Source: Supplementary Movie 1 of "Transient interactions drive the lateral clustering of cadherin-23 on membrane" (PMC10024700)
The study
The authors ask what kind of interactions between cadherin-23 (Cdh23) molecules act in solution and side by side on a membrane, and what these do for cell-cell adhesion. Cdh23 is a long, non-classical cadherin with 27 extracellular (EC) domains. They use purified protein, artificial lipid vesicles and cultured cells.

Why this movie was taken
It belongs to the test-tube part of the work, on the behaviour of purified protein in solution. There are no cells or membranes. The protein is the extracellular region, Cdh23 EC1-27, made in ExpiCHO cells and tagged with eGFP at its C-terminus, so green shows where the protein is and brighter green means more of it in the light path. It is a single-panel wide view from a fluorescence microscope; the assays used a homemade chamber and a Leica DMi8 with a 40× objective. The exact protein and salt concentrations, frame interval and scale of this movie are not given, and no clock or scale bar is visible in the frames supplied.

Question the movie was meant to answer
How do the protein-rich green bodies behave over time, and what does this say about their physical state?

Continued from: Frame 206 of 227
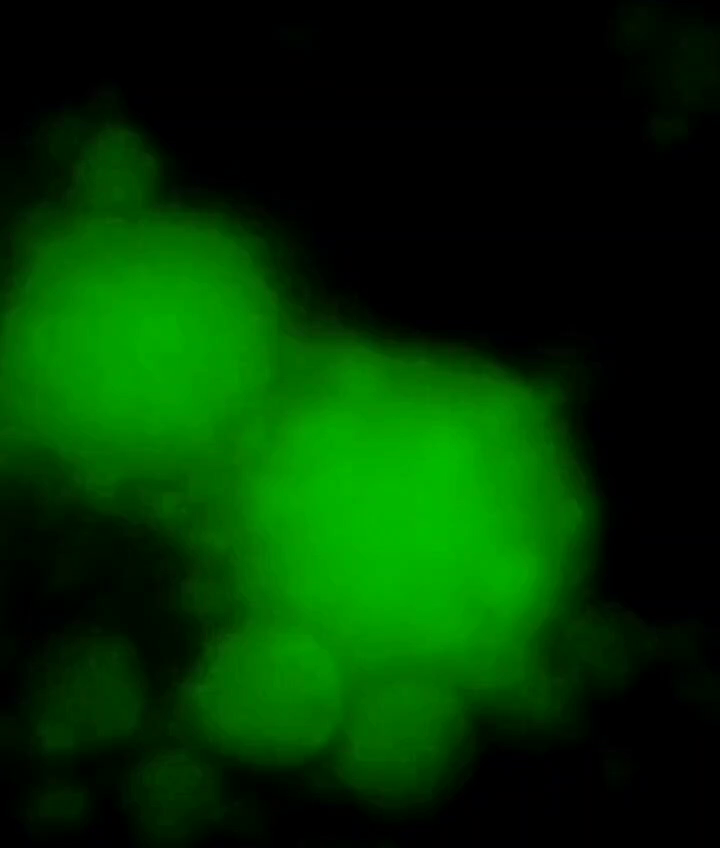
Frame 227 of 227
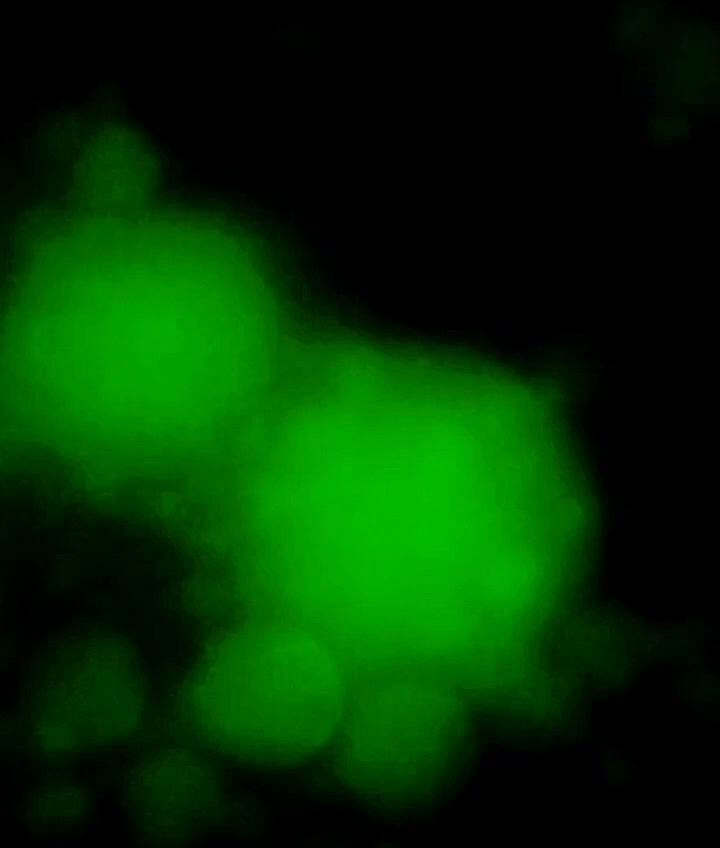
The Cdh23 droplets show no change through the end of the movie, since the same held image continues: the third fusion product, the dim zone beside the largest droplet and even the faint small bodies, which in fluid would normally jiggle or drift, stay exactly in place. This ending tells us nothing about ageing or hardening, or whether the droplets still apart would later fuse.

The answer rests on the three earlier mergers, in which droplets joined and rounded up within roughly six to twenty frames. The ectodomains alone, without membrane or cytoplasmic tail, thus form a dense phase that flows like a liquid, probably through many weak, reversible contacts. The movie does not show which EC domains make those contacts, or how fast single molecules exchange; photobleaching recovery would test the latter.

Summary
Purified Cdh23 ectodomains have separated into protein-rich droplets and a much dimmer solution before frame 1. Without membrane or cytoplasmic tail, contacts between ectodomains, probably many, weak and reversible, are likely to hold the droplets together. Droplets drift past one another, probably carried by flow that differs with depth, and three pairs merge. From about frame 23 two mid-sized droplets converge and the gap between them fills; they lose their notch between frames 30 and 36 and are nearly round by about frames 40 to 45. At frame 90 the largest droplet opens a broad bridge to its formerly angular neighbour and absorbs it within about six frames; the product is still compact at frame 138. From about frame 156 the first product joins the droplet beside it and is nearly round by frame 162. Surface tension explains each rounding, as the protein flows to reduce surface area. Other contacts persist unmerged, including the notch beside the largest droplet. From about frame 162 to 227 the movie holds one image, so it carries no further information.

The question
The bodies behave like liquid droplets: they are mostly round, and touching pairs fuse and relax into single, larger, nearly round bodies. Frames 23–45, 90–109 and 156–162 show this. The first two absorbed outlines stay gone for many frames, which argues against overlap in depth; the third is followed only until it rounds up. Rigid aggregates would have stayed lumpy, and a set gel would not flow like this. The movie answers the question clearly for liquid-like merging, but only partly for physical state as a whole. Without a time or length scale, viscosity and surface tension cannot be obtained; some elasticity remains possible. Molecular exchange is not measured, and the held ending says nothing about later hardening.

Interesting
First, contact does not ensure prompt fusion. The second pair looked joined from about frame 59 but merged only at frame 90, and the notch beside the largest droplet never opened into a bridge. In the paper's bright-field movie of fusing droplets, a pair likewise lies pressed together for over a hundred frames before it fuses. A draining film of solution or a resistant protein surface could delay fusion; here, separation in depth is equally possible. Confidence is moderate that contact can persist, and low for the cause. Confocal stacks, with calcium or salt varied, would test this.

Second, the first product's diameter matches the summed volumes of its parents within a few percent, assuming spheres. Dense-phase concentration may therefore stay constant through fusion. Confidence is moderate, limited by blurred edges. Calibrated confocal intensity and volume measurements would test it.

Third, the phase flows although one known Cdh23 contact is long-lived: the dimer of its two tip domains dissociates at only about 8 × 10⁻⁴ per second (PMC7317872). Weaker lateral contacts along the chain probably set the flow. The later fusions also take no more frames than the first, although in other condensates fusion time rises in proportion to droplet radius (PMC8514506). This gives no sign of stiffening, but frame intervals are unknown and may vary. Confidence is low. Tip-domain mutants, timed fusions across sizes and droplet ages, and photobleaching recovery would test it.

